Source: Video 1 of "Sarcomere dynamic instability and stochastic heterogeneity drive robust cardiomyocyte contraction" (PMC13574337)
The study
The authors grow cardiomyocytes derived from human induced pluripotent stem cells on micropatterned polyacrylamide gels of different stiffness (5–85 kPa), film them beating spontaneously, and track single sarcomeres with AI-based software.

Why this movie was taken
It shows one representative cell for each of three stiffnesses, in columns: 5 kPa (left), 15 kPa (middle, described as physiological) and 85 kPa (right). Top: confocal movie, played in real time (16 ms frame time), of ACTN2-Citrine, which labels the sarcomere Z-bands, shown in grey; scale bar 10 µm. The line laid over each cell (orange in the frames, called red in the caption) is the line of interest along which sarcomeres are tracked. Middle: change in sarcomere length (ΔSL, µm; negative is shorter) against time, 0 to about 5 s; coloured lines are single sarcomeres, black is their average, light blue shading marks contraction intervals, and a moving vertical line marks the current time. Bottom: length change against velocity (µm/s); red traces are single sarcomeres, black is the average, coloured dots are the current sarcomere positions.

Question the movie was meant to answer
How do single sarcomeres and their average move during beating, and does this depend on substrate stiffness?

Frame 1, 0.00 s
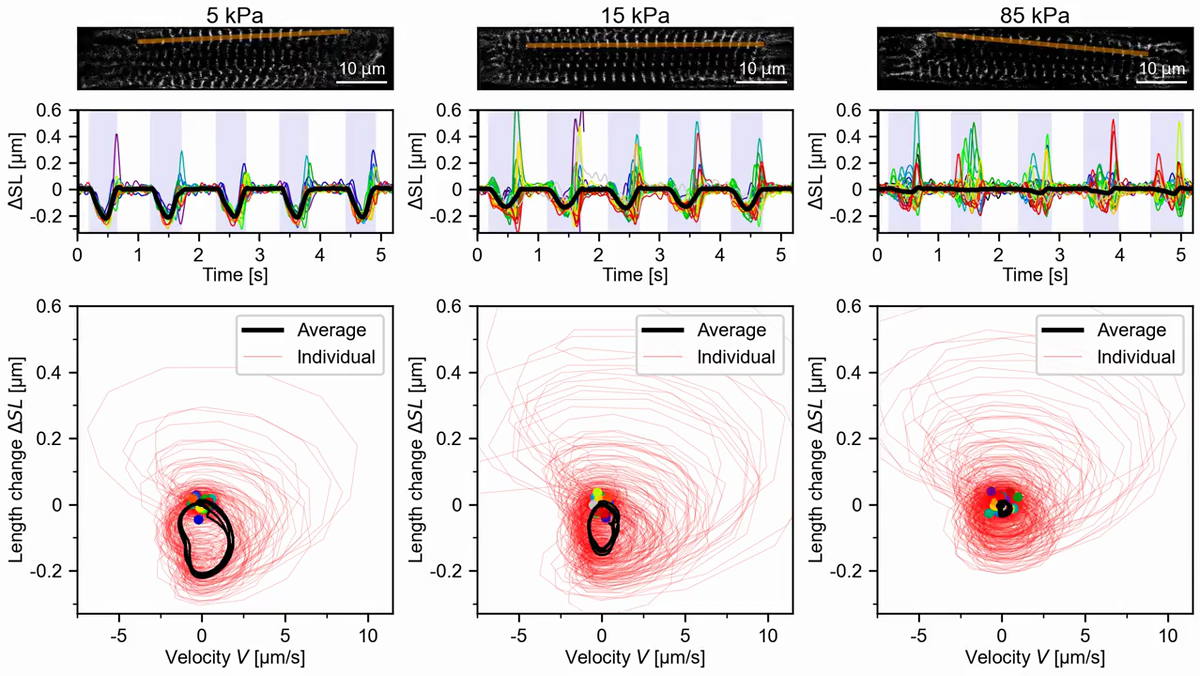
Each cell is a human iPSC-derived cardiomyocyte whose myofibrils are chains of sarcomeres in series, and ACTN2-Citrine marks the Z-bands where neighbouring sarcomeres join and anchor their actin filaments. In cardiomyocytes generally, an action potential raises cytosolic calcium, troponin-tropomyosin uncovers actin, and myosin pulls the Z-bands together; calcium removal, titin recoil and the stretched surroundings then restore length. Because the cells adhere to the gel, a stiffer gel should resist shortening of the whole chain more strongly, and the experiment asks whether single sarcomeres are held back equally.

At this moment all three cells are in diastole: the tracked sarcomeres cluster near zero length change and low velocity, before the first contraction interval, with regular Z-bands along the myofibrils. Their small scatter is probably residual motion plus tracking noise.

The plots already show the whole recording, about five beats at roughly one per second. Average shortening falls from about 0.2 µm at 5 kPa to 0.14 µm at 15 kPa and only a few hundredths at 85 kPa. Yet single sarcomeres on 85 kPa still shorten by up to 0.2 µm while others lengthen, some by 0.5 µm or more. Stiff-gel sarcomeres therefore remain active, but their opposing movements largely cancel along the chain.

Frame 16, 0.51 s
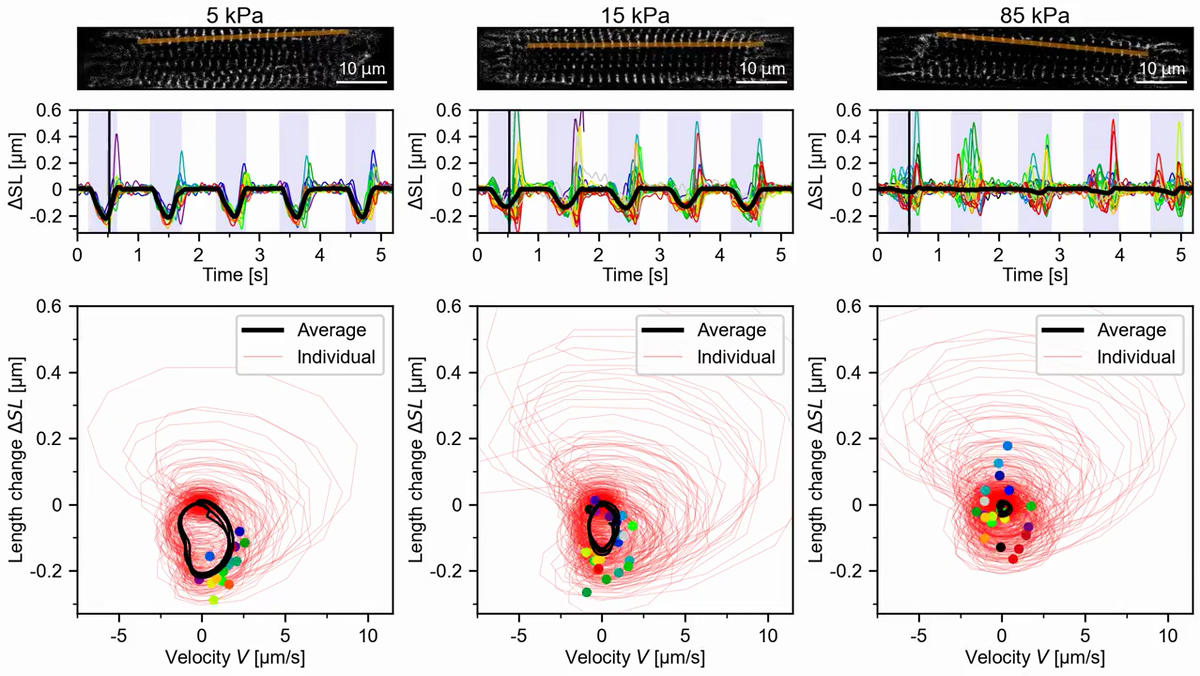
All three cells enter their first contraction at about 0.2 s, but only on 5 kPa do the sarcomeres move largely together. There they shorten at roughly 1–3 µm/s, nearly stall around 0.2 µm shorter by 0.41 s, and by 0.51 s most are re-lengthening, probably as cross-bridges detach and elastic recoil from titin and the gel takes over.

On 15 kPa the sarcomeres take turns. Some are slightly stretched at 0.27 s while others already shorten; several of these late starters are still shortening at 0.41 s, when others have begun to lengthen. By 0.51 s lengths run from near rest to about 0.26 µm shorter.

On 85 kPa the average barely moves, yet individuals range from about 0.17 µm shorter to 0.18 µm longer, and different sarcomeres are stretched at different moments. With total length nearly fixed, one sarcomere can shorten only if another yields, so this looks like a tug-of-war in series. Staggered activation could also contribute; calcium is not imaged here.

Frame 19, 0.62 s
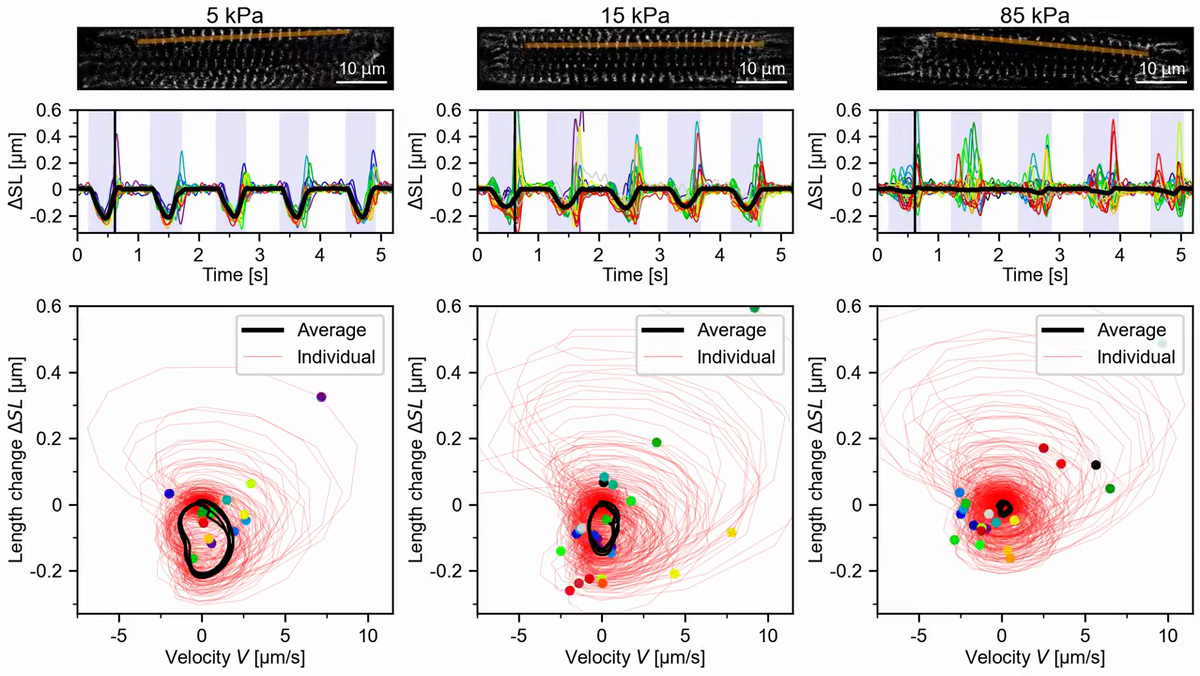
Relaxation is breaking up into sudden yielding of single sarcomeres, even on 5 kPa. There most sarcomeres drift back toward rest at a few µm/s, but one goes from about 0.2 µm short at 0.55 s to 0.33 µm over-stretched, at 7–9 µm/s.

On 15 kPa one of the most shortened sarcomeres yields first, reaching almost 0.6 µm beyond rest, while several others still shorten to about 0.26 µm below it. On 85 kPa one sarcomere shoots from near rest at 0.55 s to about 0.49 µm stretched, still lengthening at nearly 10 µm/s, although the average hardly moves. Around it roles reverse: sarcomeres that were short at 0.51 s are now stretched and lengthening at 2–6 µm/s, while those stretched then have shortened back.

Lengthening far past rest means a sarcomere is pulled, not just recoiling. Probably its cross-bridges detach under load as activation fades, and still-active neighbours and gel tension stretch it until titin resists. In isolated myofibrils, too, fast relaxation begins when a few weaker sarcomeres suddenly lengthen [PMC7932984]. The Z-bands themselves part by matching distances, so these large stretches are not just tracking error.

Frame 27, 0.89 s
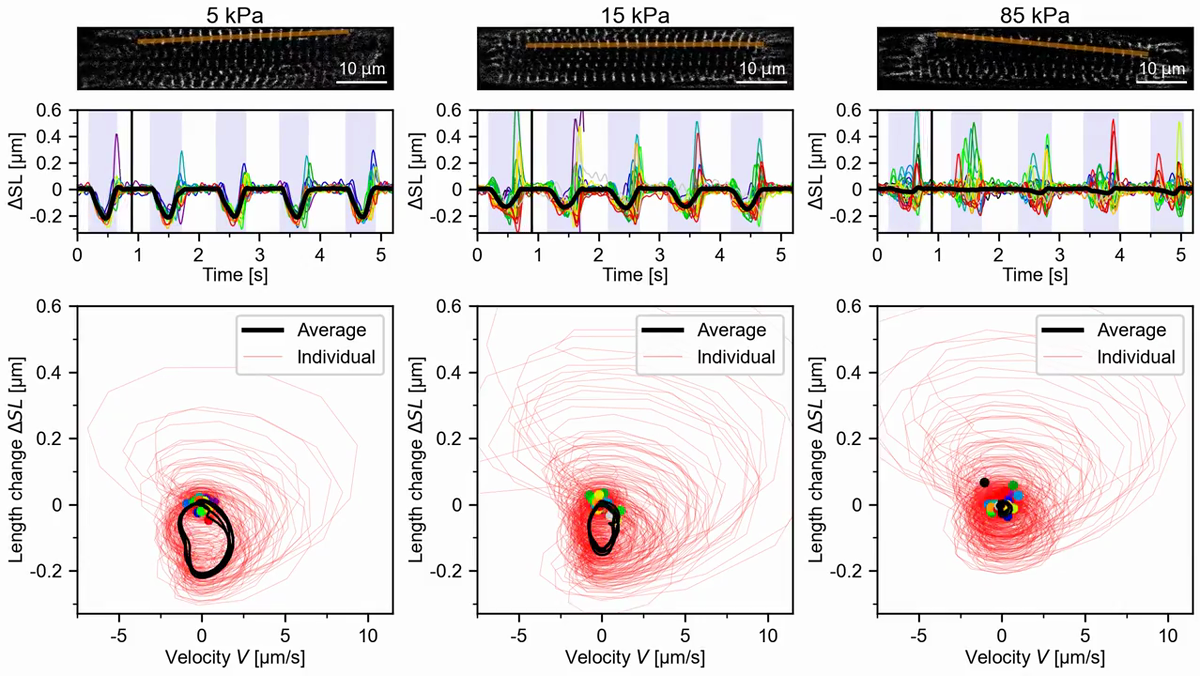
All three cells finish relaxing and return to diastole, and the over-stretched sarcomeres snap back within tens of milliseconds. On 5 kPa the yielding sarcomere peaks near 0.41 µm beyond rest at 0.65 s, then is almost back by 0.72 s, recoiling faster than most sarcomeres shortened during the contraction.

On 15 kPa two more sarcomeres yield after the first, lengthening at 8–9 µm/s at 0.65 s while others are still about 0.3 µm short. By 0.72 s the stretched ones recoil at 5–7 µm/s as the last short ones lengthen. The 85 kPa cell makes the largest stretch of all its beats: the sarcomere that shot out passes 0.6 µm beyond rest at 0.65 s, its neighbour follows to 0.32 µm at 0.68 s, and by 0.72 s both are within about 0.13 µm of rest, recoiling at 5–6 µm/s as short sarcomeres lengthen.

This pairing suggests that stretched titin pulls the remaining short sarcomeres back to length as their cross-bridges let go, although residual active force could contribute to the recoil. The 5 and 85 kPa chains settle by about 0.75 s, the 15 kPa chain slightly later. Sarcomeres return near their starting lengths, so yielding here is reversible, not damage.

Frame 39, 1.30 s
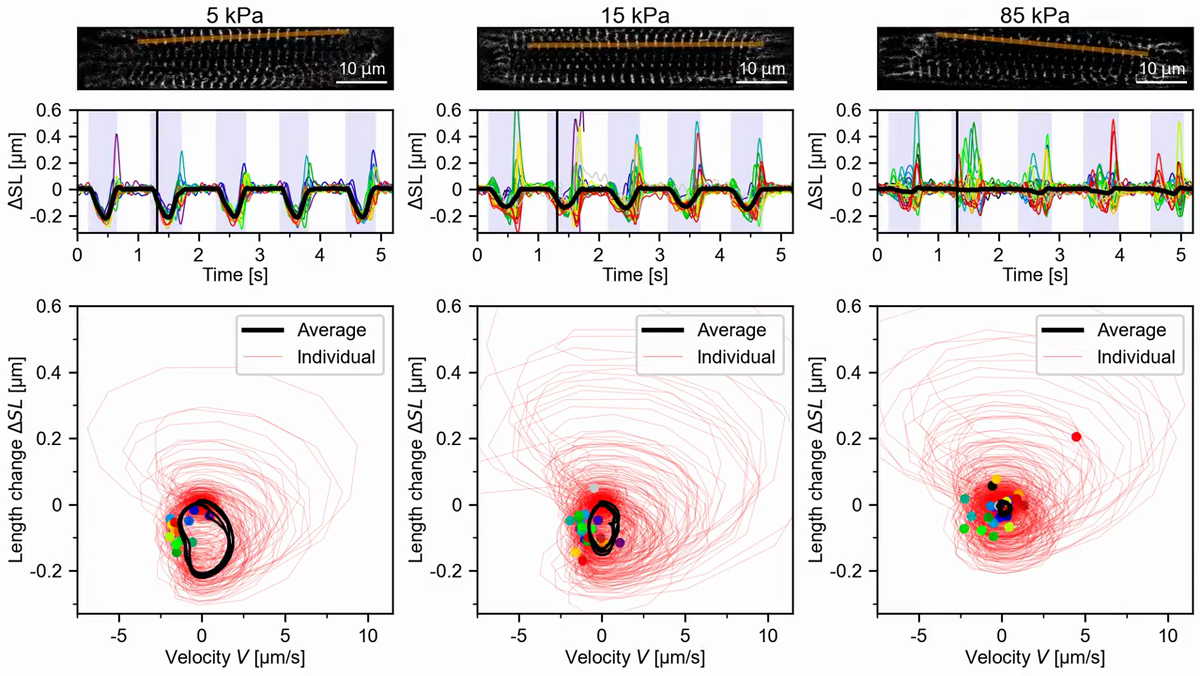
All three chains rest, then start a second beat at about 1.15–1.25 s, and again stiffness sets how far their sarcomeres can move together. Until then they hover within a few hundredths of a micrometre of rest length, with no sustained tension imbalance visible.

On 5 kPa nearly all sarcomeres are shortening at 1.30 s, many at 1–2 µm/s and up to 0.14 µm short. On 15 kPa a few are first slightly stretched as others begin to shorten, and by 1.30 s most shorten while one already lengthens from about 0.12 µm short.

On 85 kPa many sarcomeres shorten by up to 0.1 µm, but one is thrown from near rest at 1.23 s to 0.21 µm stretched, still lengthening at 4–5 µm/s. Fading activation, suggested earlier for yielding, cannot easily explain such an early event. More likely, a weaker or later-activated sarcomere is overpowered by its neighbours because the stiff gel hardly lets the chain shorten.

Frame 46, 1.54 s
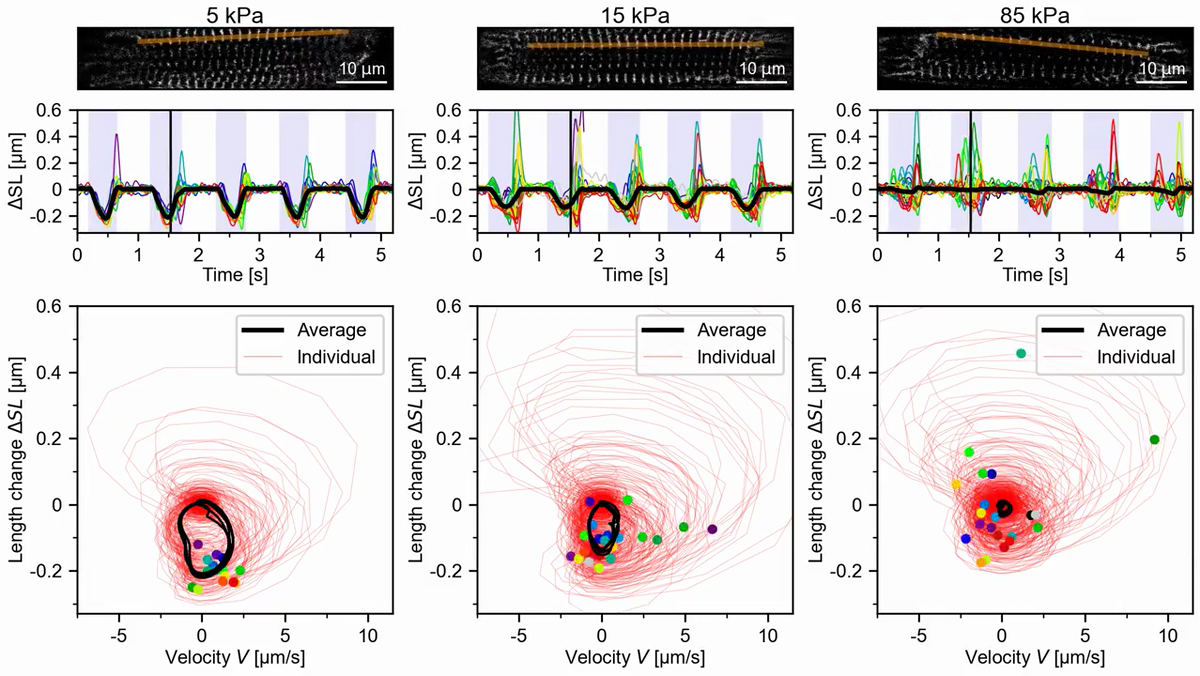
On 85 kPa the sarcomeres now give way one after another throughout the contraction. The first to yield peaks near 0.26 µm stretched at 1.33 s and is re-shortening at almost 5 µm/s by 1.37 s, just as two neighbouring sarcomeres further along the chain lengthen at 5–6 µm/s. One of these exceeds 0.35 µm by 1.44 s, another sarcomere reaches about 0.46 µm by 1.54 s, and the one next to it is already following at 9 µm/s. The average hardly changes. This succession weakens my idea of one weak or late sarcomere: probably load shifts along the chain, sometimes to a direct neighbour, ripping cross-bridges off wherever they hold least, while stretched titin and reattaching myosin rescue earlier yielders.

On 5 kPa the compliant gel lets nearly all sarcomeres shorten by about 0.2–0.29 µm and stall near 1.47 s; most then begin gentle re-lengthening. On 15 kPa they stay together until about 1.44 s, then split: a few lengthen at 3–7 µm/s by 1.54 s while others still shorten, so relaxation again starts sarcomere by sarcomere.

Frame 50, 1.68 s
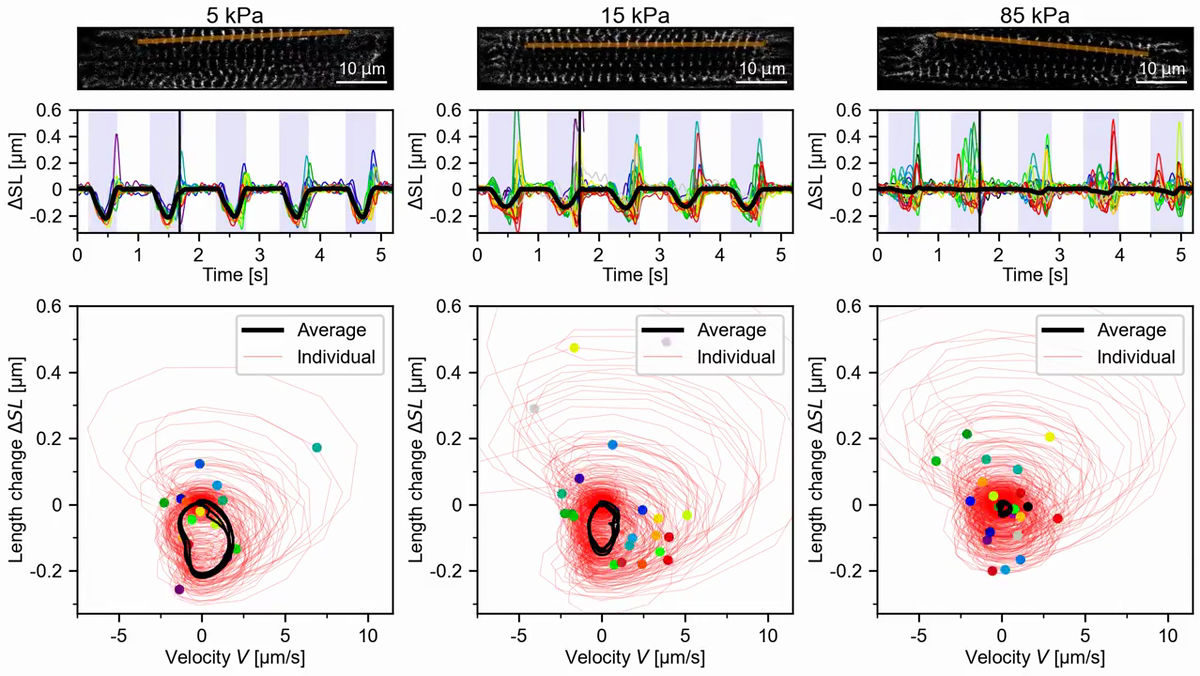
Late contraction passes into relaxation on 5 and 15 kPa. On 5 kPa most sarcomeres re-lengthen at 2–4 µm/s and are near rest by 1.64 s. One shortens further, to about 0.26 µm below rest at 1.68 s, while another yields at 7 µm/s and reaches 0.17 µm beyond rest. The one holding on is the very sarcomere that yielded in beat 1, so yielding is not simply the mark of one fixed weak sarcomere.

On 15 kPa yielding comes in waves. A sarcomere near one end lengthens at 11 µm/s to about 0.5 µm beyond rest near 1.61 s, as a group peaks at 0.1–0.19 µm and recoils. Another passes from about 0.26 µm short at 1.61 s to nearly 0.5 µm stretched by 1.68 s. Most remaining short sarcomeres start lengthening only by 1.64 s. Such speed suggests collective cross-bridge rupture under load.

On 85 kPa yielding passes between direct neighbours: as one sarcomere recoils from 0.46 µm, the next reaches about 0.5 µm near 1.60 s and the third nearly 0.3 µm by 1.64 s. Later peaks are lower, near 0.2 µm, probably because active tension is fading.

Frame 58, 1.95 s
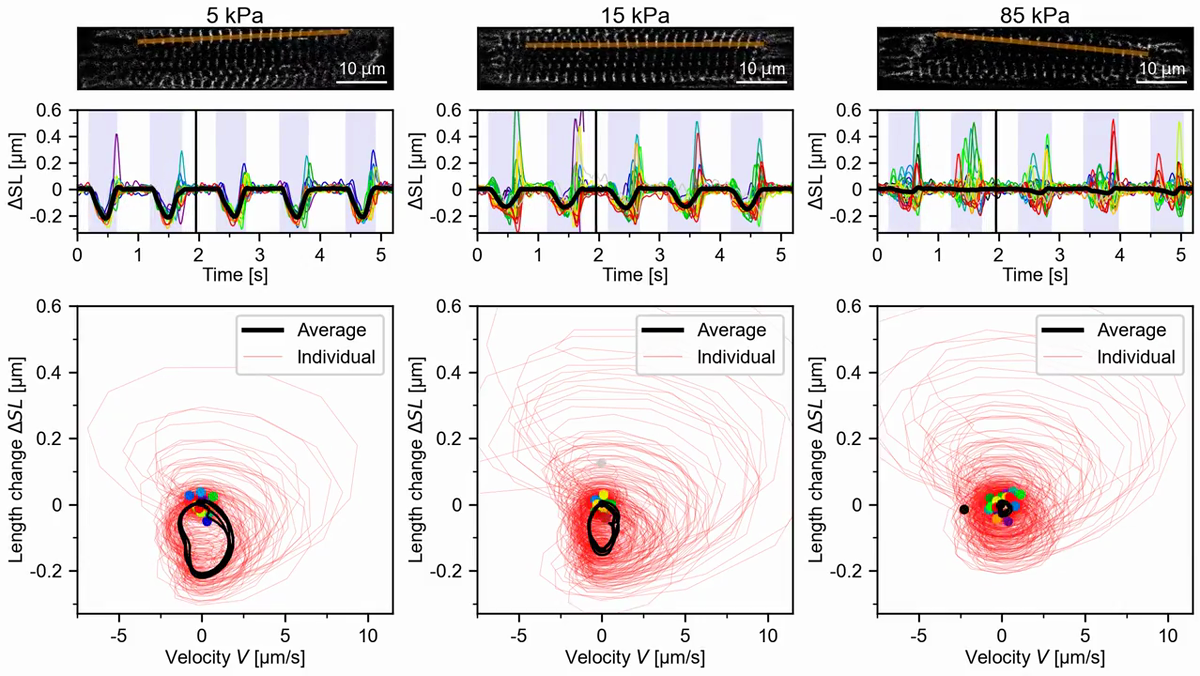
All three chains finish relaxing and return to diastole. On 85 kPa the exchange is now clear: at 1.71 s the most stretched sarcomeres, 0.1–0.18 µm beyond rest, recoil at up to 4 µm/s while several of the shortest lengthen at 2–3 µm/s. By 1.78 s nearly all lie within about 0.06 µm of rest. This supports stretched titin helping to pull short neighbours back as their cross-bridges release.

On 5 kPa the yielder turns around near 0.29 µm and has returned by 1.78 s, together with the last short sarcomere. On 15 kPa the remaining short ones lengthen at about 2–3 µm/s and settle by about 1.8 s. One trace near the chain's end spikes again past 0.6 µm near 1.72 s and breaks off, but the Z-bands there are close to rest, so this is probably a tracking fault. Another, at the opposite end, still sits 0.13 µm high at 1.95 s, probably for the same reason.

On 85 kPa the end sarcomere keeps swinging between about 0.09 µm short and 0.05 µm long until 1.95 s. Residual local activity is possible, but tracking error is likelier, since the others show no clear matching motion.

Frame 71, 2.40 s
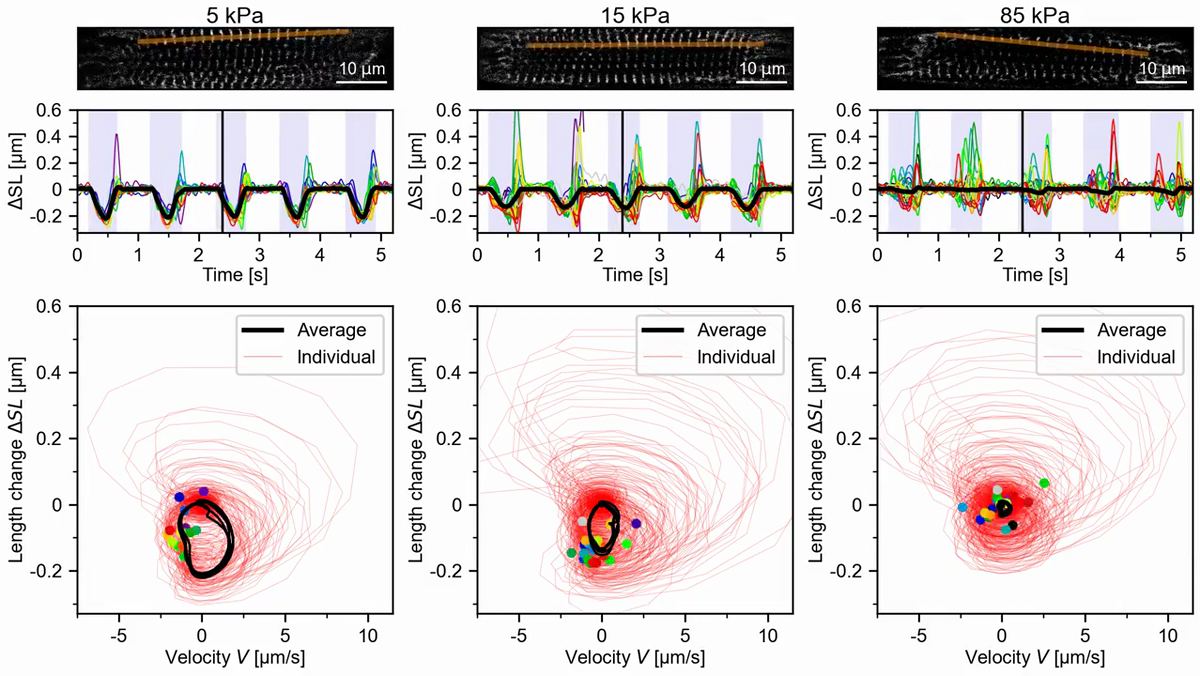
All three chains rest, then each starts its third beat on its own rhythm: the 15 kPa cell at about 2.15 s, the other two at about 2.3 s. They began the first beat almost together, so their spontaneous pacemaking has drifted apart, and a single moment no longer compares equal stages of contraction.

On 15 kPa the sarcomeres again start in turn, and in the same pattern as in beats 1 and 2: at 2.19 s a group in the middle of the chain is stretched by about 0.05 µm while sarcomeres toward one end are already short. This staggering therefore looks built into the chain, through uneven strength or activation, rather than random. By 2.40 s most are 0.1–0.18 µm short, but a few already lengthen at 1–2 µm/s, probably yielding to neighbours still pulling. The trace that sat high jumps between 0.06 and 0.13 µm during rest, supporting a tracking fault.

On 5 kPa most shorten together at 1–2 µm/s, with a couple lagging slightly stretched. The 85 kPa cell is barely past onset; shortening and stretching remain below 0.1 µm, and no sarcomere has yet yielded as strongly as the one thrown out early in beat 2. There the early yield does seem to depend partly on chance in cross-bridge attachment.

